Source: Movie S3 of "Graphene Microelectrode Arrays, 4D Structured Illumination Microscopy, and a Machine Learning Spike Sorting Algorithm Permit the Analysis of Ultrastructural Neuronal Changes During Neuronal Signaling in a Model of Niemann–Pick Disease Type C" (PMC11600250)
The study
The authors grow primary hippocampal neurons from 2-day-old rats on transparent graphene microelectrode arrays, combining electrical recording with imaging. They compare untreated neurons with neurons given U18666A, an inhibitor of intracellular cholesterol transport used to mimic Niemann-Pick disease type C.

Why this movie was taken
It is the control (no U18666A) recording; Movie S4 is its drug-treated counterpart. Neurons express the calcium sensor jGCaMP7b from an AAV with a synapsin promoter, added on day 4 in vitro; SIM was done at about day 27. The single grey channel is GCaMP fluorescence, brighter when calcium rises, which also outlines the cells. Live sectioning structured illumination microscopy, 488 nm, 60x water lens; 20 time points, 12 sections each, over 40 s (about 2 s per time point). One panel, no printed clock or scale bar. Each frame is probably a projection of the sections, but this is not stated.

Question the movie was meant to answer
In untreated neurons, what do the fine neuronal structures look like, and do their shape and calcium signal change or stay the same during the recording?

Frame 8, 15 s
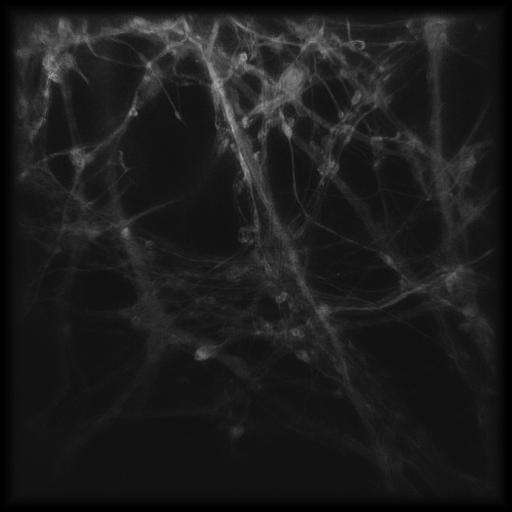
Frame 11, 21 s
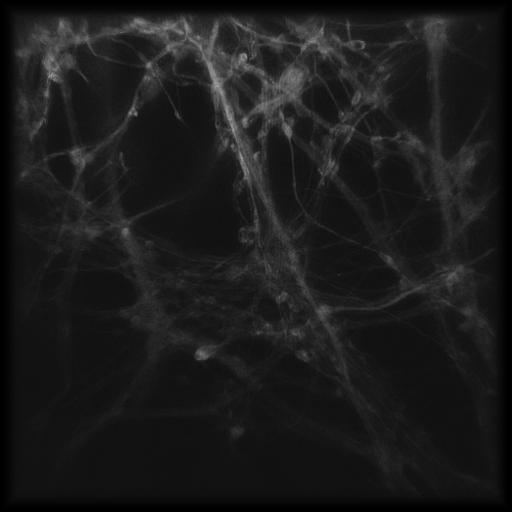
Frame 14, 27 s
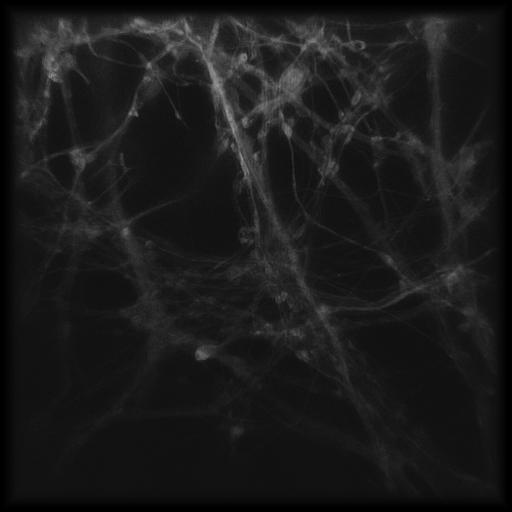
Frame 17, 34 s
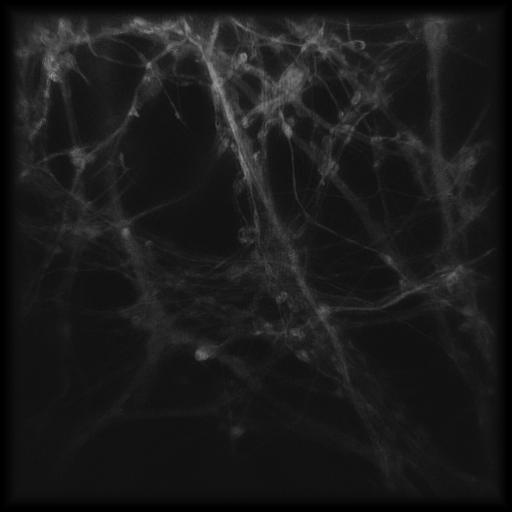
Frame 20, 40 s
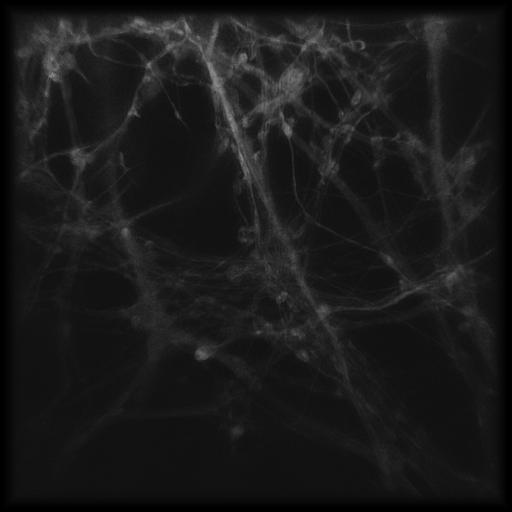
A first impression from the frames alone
One small lobe turns into a pointed protrusion that is still lengthening at the end. Seen: from about 21 s the lobe narrows, points into the gap and advances by about the width of a thin process, while its parent neurite stays fixed. Its tip brightens relative to the fading network without a later decay. Known: actin drives spine and filopodium motility over seconds to minutes. Inference: this may be persistent actin-driven outgrowth in a four-week culture, with sensor-filled cytoplasm entering the tip. A slow local calcium rise that supports growth would give the same brightening. A loose lobe bending into the imaged depth is the main rival.

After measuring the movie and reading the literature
A spine-sized bump reshapes into a point
In one untreated culture, one bump about half a micrometre wide narrowed, swung and became pointed over roughly 15 to 20 seconds with no clear calcium event, which looks like ordinary spine or bouton shape-shifting, although a bump simply tilting in depth cannot be ruled out.

The tests that would settle the cause cannot be run here: there are no separate z-sections, no volume marker and no actin label. What follows concerns one lobe in one movie.

The lobe's outline does change. A bump about half a micrometre wide is round until about 21 s, then narrow and pointed into the gap by 27-34 s. Its half-height tip advances 1.5 pixels, roughly 0.15 um, against 0.16 pixel of jitter; the sister lobe does not move and drift is at most about 0.2 pixel. It shows the largest local gain in the field, yet by a whole-patch shape measure it ranks only 14th of 214 bright spots, so it is not exceptional.

Outgrowth is too strong a word. The lobe first shortens from 7.2 to 5.8 pixels, then extends to 7.6-8.3 while swinging about 30 degrees. Net gain over its early length is 0.4-1.1 pixels. Growth at the end depends on the measure: half height levels off after frame 17, while a fixed contour creeps on.

The brightening tip is weak evidence for calcium. Whole-lobe signal ends where it began relative to the network and the sister lobe (both 1.01), but ends 14% higher relative to the parent above it. Residuals around bleaching match those of neighbours. Injected one-second transients of 15% were detected 15 times in 16, of 10% only 8 in 16. Small or slow rises are therefore not excluded. Material moving into the tip is the simplest reading, not a proof.

The best explanation is ordinary spontaneous reshaping of a spine or bouton; actin is inferred from the literature. The main rival is a lobe of constant length tilting into the image plane. In its favour, a nearby Y-shaped process shortens by 2.1 pixels from about the same time, which might reflect shared movement. Against a shared focus shift, 214 spots show no common step and sharpness stays flat.

By eye, similar reshaping occurs in Movie 1, 1 of 3 other movies; the other two could not be tested. The paper shows such a change in Fig. 4c,d and associates it with calcium peaks, leaving causality open, but does not mention this lobe, which lies outside the enlarged box.

The nearest paper, PMC7889935, already describes spontaneous spine elongation and tilting in cultured neurons. Brief spine head protrusions of about 40 s are also cited in PMC3656002. What is left is one extra example without a clear calcium event, in contrast to presynaptic filopodia that usually follow raised calcium (PMC13715708). That is too little to claim.

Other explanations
1. A lobe of constant 3D length swinging into the image plane: about 23%, possibly part of the main explanation. For: swing of about 30 degrees, loss beside gain, roughly conserved signal, frames probably projected. Narrowing does not exclude it. The Y-process shortening begins at frame 11, close to the lobe's onset at frames 11-12, which could mean a shared small movement of loose structures. Against a shared focus shift: across 214 spots shape-change timing shows no common step then (9-13 per boundary at frames 10-13, more at the end) and sharpness is flat.
2. Start of persistent outgrowth: about 6%. For: contour still creeping at frame 20. Against: half height levels off after frame 17, small net gain, movie ends.
3. Local calcium rise as cause of the brightening: about 4%. For: 14% rise relative to the parent above, and about 13% recovery against the sister lobe from mid-movie. Against: whole-lobe residuals around bleaching (SD 2.8%) match sister lobe and neighbours. Injected one-second-decay transients were caught 15 of 16 times at 15% and 16 of 16 at 20%, but only 8 of 16 at 10% and 1 of 16 at 5%. Small, slow or between-sample rises, or a rise balanced by volume loss, remain possible.
4. Artefact: about 2%. Change is smooth over several frames and absent in the sister lobe; block noise near the tip makes sub-pixel detail unsafe.

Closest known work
Nearest, PMC7889935 (opened): spontaneous spine shape fluctuations in cultured neurons, imaged about every 10 s, with descriptors of elongation and tilting and an actin model. Same kind; differs in label, age (12 and 19 days) and confirmed spine identity. Left as new: only one further example, at 2 s sampling, with a calcium sensor showing no clear transient.
PMC11600250 (source; opened): same preparation and sensor, shape change over 40 s in Movie S1, linked there to calcium peaks.
PMC3656002 (opened): spine head protrusions after chemical LTP, >20 min, rare without stimulation; states that transient ones last 40 s on average, citing Hu et al. 2008 in that passage (PMC6671621, not available).
PMC4840984 (opened): spine head protrusions in slices, lifetime about 16 min; formation did not depend on spine calcium stores. Slower.
PMC13715708 (opened): presynaptic filopodia deforming boutons, usually preceded by raised calcium; here none clearly detected, bouton identity unknown.
PMC6427002 (opened): time-lapse 3D-SIM of spine shape in cultured neurons, every 10 min.

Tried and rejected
Fixed-grey-level tip tracking: biased by bleaching, kept only beside half-height and bleach-corrected contours. First half-height tracks of other free tips (Y-process, hanging process, left spine) failed with jitter 1-3 px; two targets returned zeros. The Y-process was re-measured with a dedicated profile and does shorten. Column trace of the Movie 1 bump caught the structure above it. Shared focus step as the cause: not supported. Fast calcium transient >=15%: not supported, with an injected-signal control. Unqualified 'signal conserved': narrowed, because the parent-referenced ratio rises 14%. Movies 2 and 4: not testable. Hu et al. 2008: not available.

